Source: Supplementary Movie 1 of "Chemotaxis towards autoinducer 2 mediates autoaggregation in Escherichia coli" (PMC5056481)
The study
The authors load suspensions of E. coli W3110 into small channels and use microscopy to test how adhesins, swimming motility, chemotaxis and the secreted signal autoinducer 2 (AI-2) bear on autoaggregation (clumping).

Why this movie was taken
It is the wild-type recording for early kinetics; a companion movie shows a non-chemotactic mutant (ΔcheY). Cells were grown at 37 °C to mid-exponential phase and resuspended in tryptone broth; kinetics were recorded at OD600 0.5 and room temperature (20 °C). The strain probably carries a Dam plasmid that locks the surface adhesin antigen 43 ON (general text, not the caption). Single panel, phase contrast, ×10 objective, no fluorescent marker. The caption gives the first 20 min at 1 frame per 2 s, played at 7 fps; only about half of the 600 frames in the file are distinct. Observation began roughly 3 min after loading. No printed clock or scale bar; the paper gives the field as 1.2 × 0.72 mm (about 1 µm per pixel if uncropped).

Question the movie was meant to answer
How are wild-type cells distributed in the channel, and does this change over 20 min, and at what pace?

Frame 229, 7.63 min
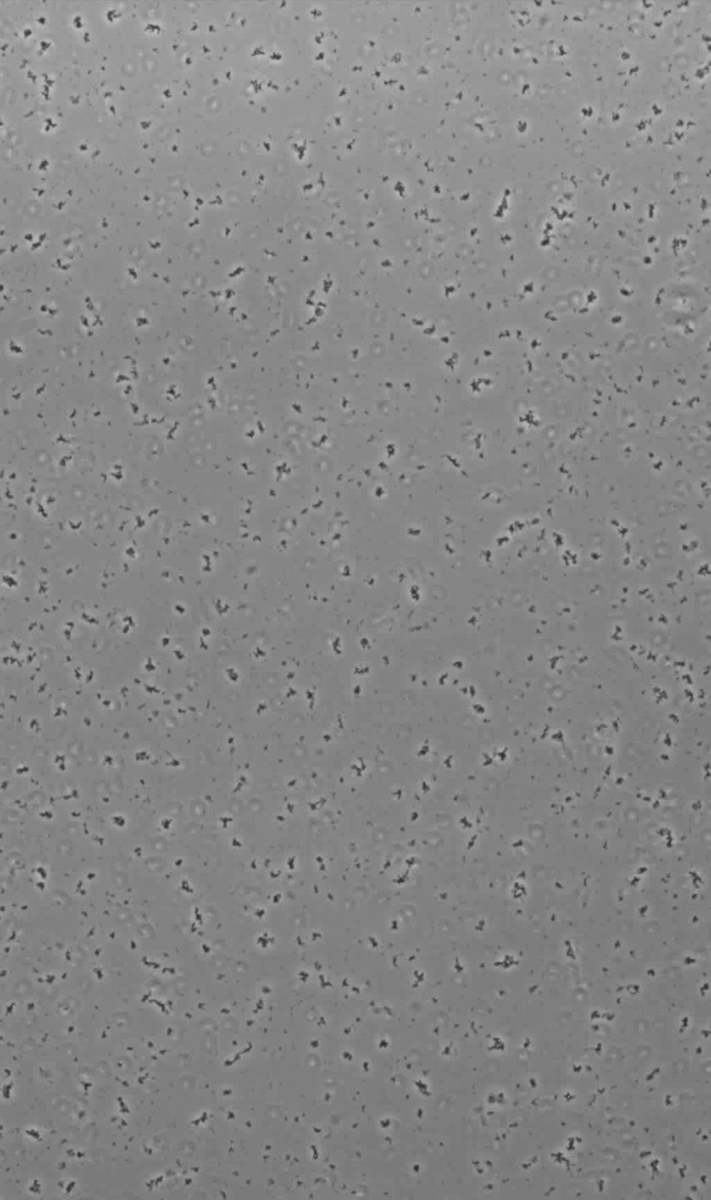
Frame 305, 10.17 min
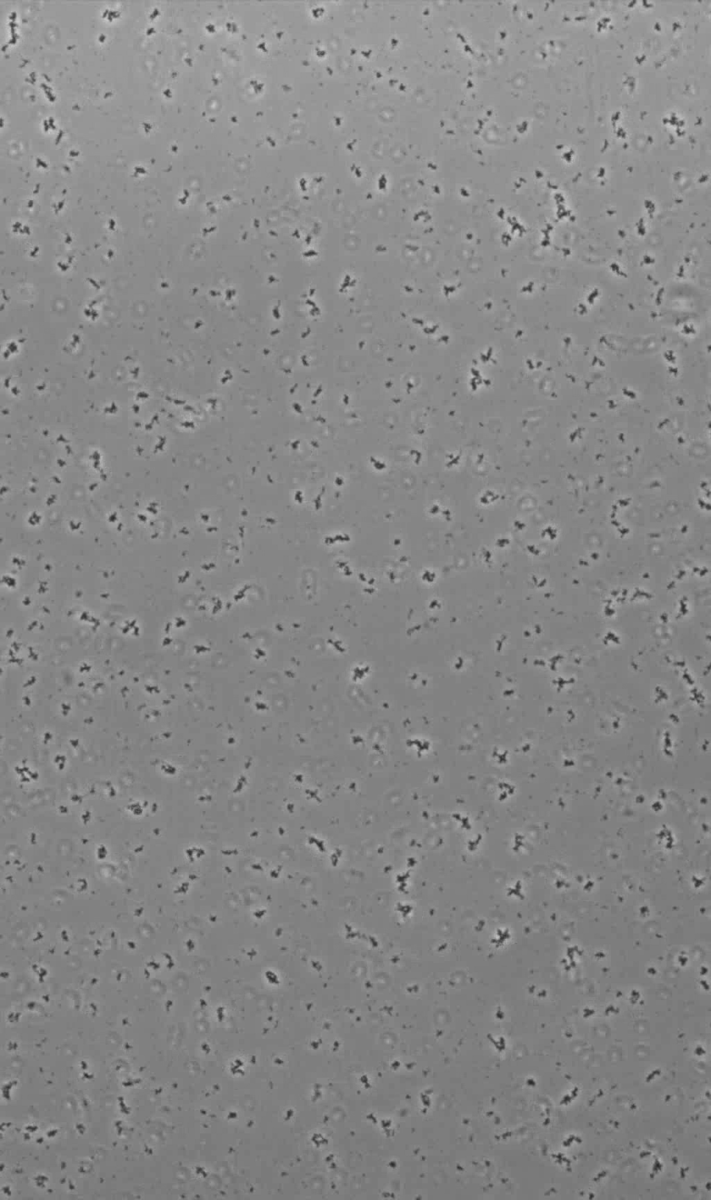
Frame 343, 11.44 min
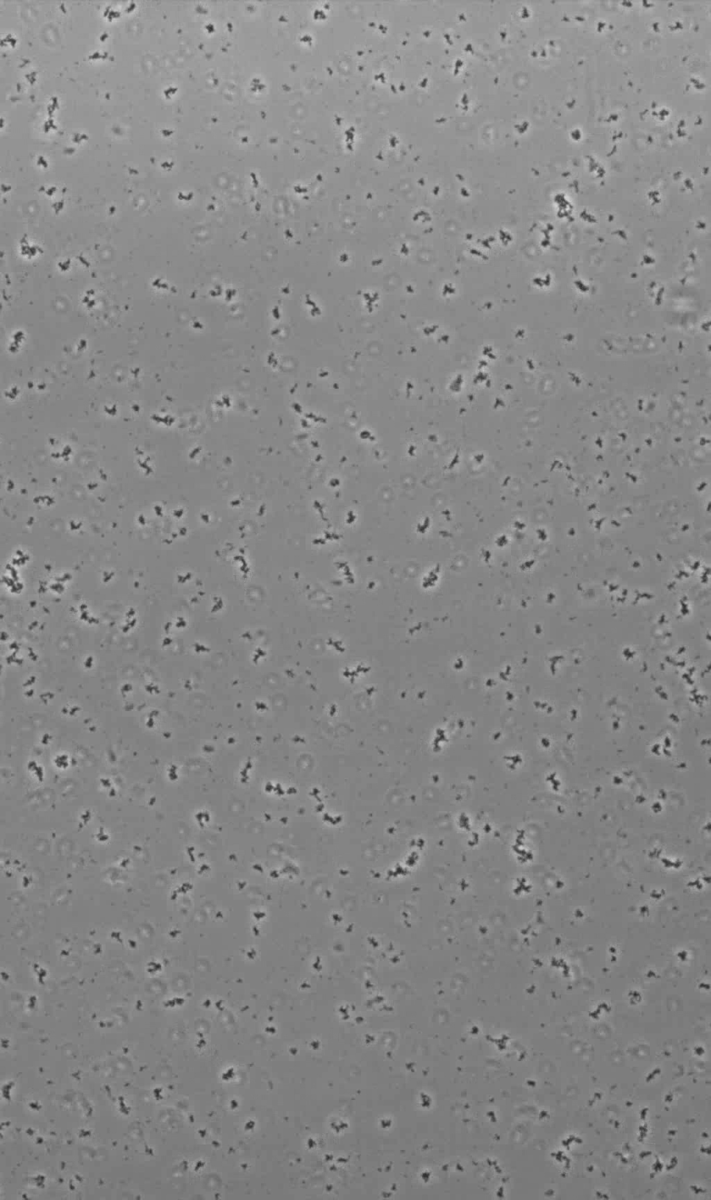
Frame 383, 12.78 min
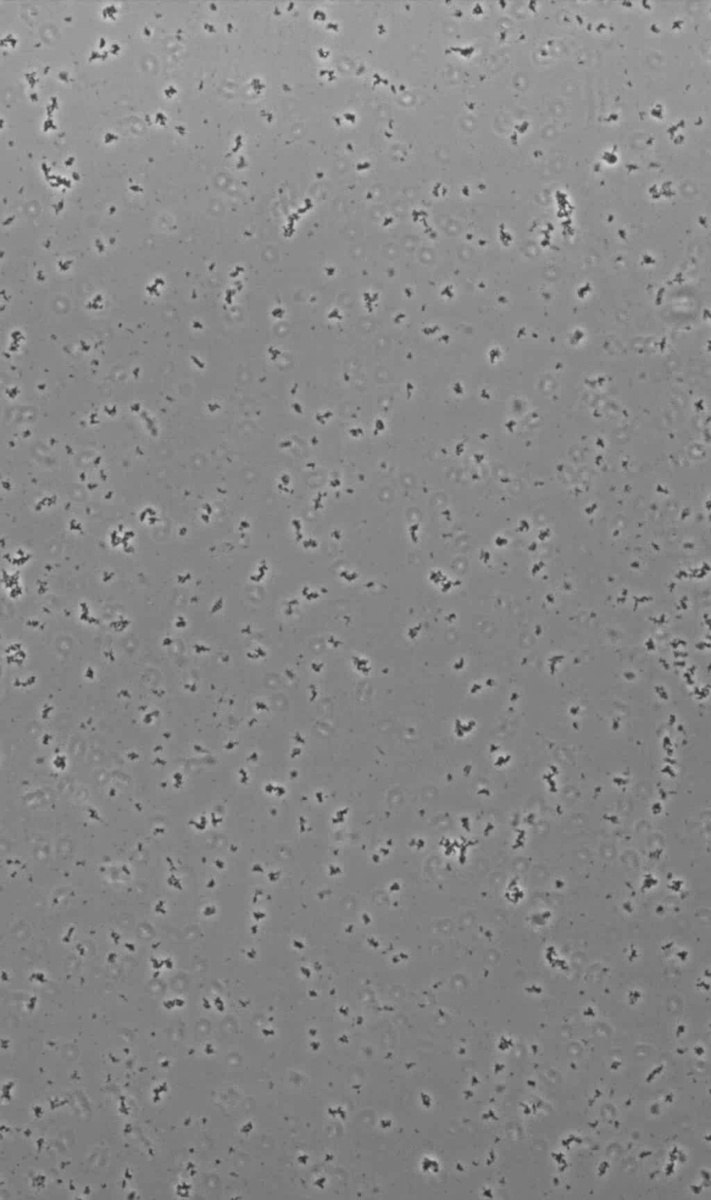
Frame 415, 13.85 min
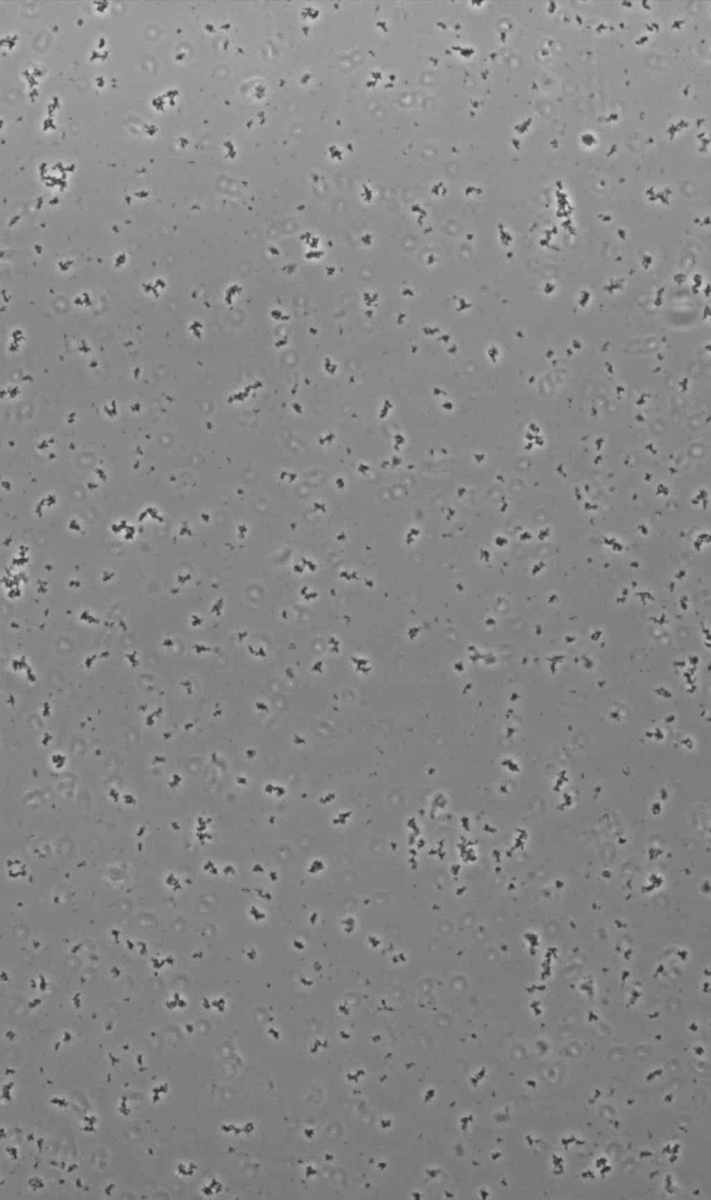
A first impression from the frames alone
The largest aggregate is built on one anchor held for about 13 min. The frames show a cluster at what looks like the same spot from about 6.9 min. It sits beneath the tall aggregate through 16.2 min, becomes the left foot of the arch at about 16.4 min, and is still there at 20 min. Other bodies join, leave, swing and dock around it while mobile clusters nearby move tens of micrometres. The notes follow the moving parts but do not single out this anchor. I infer that firm adhesion to the floor makes a cluster a fixed target, and that the biggest aggregates nucleate there rather than at a chemical centre. Cell identity within the foot cannot be followed continuously in the sampled frames.

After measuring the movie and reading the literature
Biggest bacterial clump bridges two fixed clusters
The largest clump of E. coli in this one film was made when a loose cluster joined two neighbouring clusters that had each held one spot almost from the start, but only 4 of the 22 large clumps contained such a long-fixed spot, fewer than chance predicts.

First what fails: the general rule that the biggest aggregates nucleate on fixed anchors. Of 22 aggregates of at least 150 px at frame 560, only 4 held a core fixed for the preceding 355 frames, where 10.0 are expected if anchors fall in proportion to area; for 200 frames it is 7 against 14.3, and at frame 599 it is 13 of 23 against 14.5. Of the fifteen largest, eleven lacked a 355-frame core, and several were assembled from travelling pieces. The tests that would settle the cause, passivated channels and adhesin mutants, cannot be run on these files.

The single observation holds and extends. The foot cluster is there within the first half minute to two minutes, its site is occupied in every block from frame 31, and from frame 25 to 553 it shifts no more than 2 px in the tracked samples. Its shape recurs in view after view. It behaves as one persisting cluster, not a spot that others visit. Its tip is remodelled from about frame 575.

The word 'one' is wrong. A second fixed site lies about 36 px away, occupied almost continuously from about two minutes, though with a thinner core and a change of shape near frame 240. The tall aggregate stood there. At frames 486-488 its free end swung round; at 489-492 a blurred third cluster came into focus and filled the gap to the foot. The foot gives about 127 of 484 px. Such persistence is rare: 7 of 400 dark sites sampled. This is one event in one movie. That the clusters adhere to a channel surface, and that the third came from another depth, is inferred. I withdraw the idea that docking stilled the large body, which was still before the bridge formed.

Some measurements lean the other way. Fixed fraction correlates weakly with size over all clusters (rho 0.14-0.19), and forward tracking from frame 250 ends with larger anchored than free clusters in two of three size classes, with few survivors. A modest advantage is not excluded.

Non-chemotactic cells also make long-fixed cores, so fixation does not need chemotaxis; their lower density may reflect lower contrast.

The source passages, Figs 1, 3 and 7 and Supplementary Fig 7 show no fixed seeds or bridging. The nearest opened paper, on Neisseria, has merging surface clusters that absorb immobile cells. What is left as new is one clear example in motile E. coli.

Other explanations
1) Anchors generally nucleate the largest aggregates: fits the single largest and the weak positive trends; against it, 4 of 22 where 10.0 are expected. About 0.12.
2) Sediment at rest without adhesion: neighbours in the same plane turn and travel while the foot stayed within 2 px through a docking; adhesion favoured but not tested. About 0.10 for the foot.
3) Fixed dirt on the optics: the foot appears as small bodies joining, grows and is remodelled. Below 0.03.
4) Different clusters replacing each other at one spot: continuous occupancy and conserved shape argue against it for the foot, below 0.05; for the upper site, whose shape changed near frame 240, about 0.15. Turnover of single cells cannot be excluded.
5) Attraction to self-made AI-2: not testable for one cluster. Fixed cores in delta-cheY show only that fixation does not need chemotaxis.

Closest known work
Nearest opened: PMC4565587 (passages): N. gonorrhoeae clusters on a surface merge, lose mobility above a critical size, and incorporate immobile cells they run over. Same: surface-held bodies absorbed into growing clusters. Differs: type IV pili, hours, immobility follows size; here fixation precedes growth. Left as new: one example in motile Ag43 E. coli of two early-fixed clusters bridged by a third.
PMC5056481 (source, opened): stepwise size changes and reversible joining; no position, fixation or bridging in passages read.
PMC6420035 (opened, passages): simulated preferential attachment of planktonic cells to surface aggregates, citing rich-get-richer in P. aeruginosa. Same idea of a fixed target; a model, with single cells.
PMC7568532 (abstract only): mostly sessile Caulobacter rosettes driven by motile members.
PMC5822344 (abstract only): E. coli microcolonies moving at an air-liquid interface.

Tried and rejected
Checks gave no usable output (memory error; empty) and were redone in chunks. No near-identical consecutive frames were found (minimum mean change 1.78 grey levels), so 'half distinct' was not reproduced; recompression could hide repeats. A window ending at 599 under-counted the arch after its foot was remodelled; windows ending at 560 and a tolerant criterion were added. The raw rise of anchored share with size is a size effect under the null. The claim, in my first version, that docking made the large body still is withdrawn: 210 px fixed after vs about 83 px before compares 76 frames with 216, and the body was already still at 488-491, before the bridge formed. 'Ten of 15' without a core is corrected to 11 of 15 for 355 frames (10 for 200). Whole-field drift was not computed; fixed cores stand in for it. Whether two fixed sites in one aggregate exceed chance was not tested.

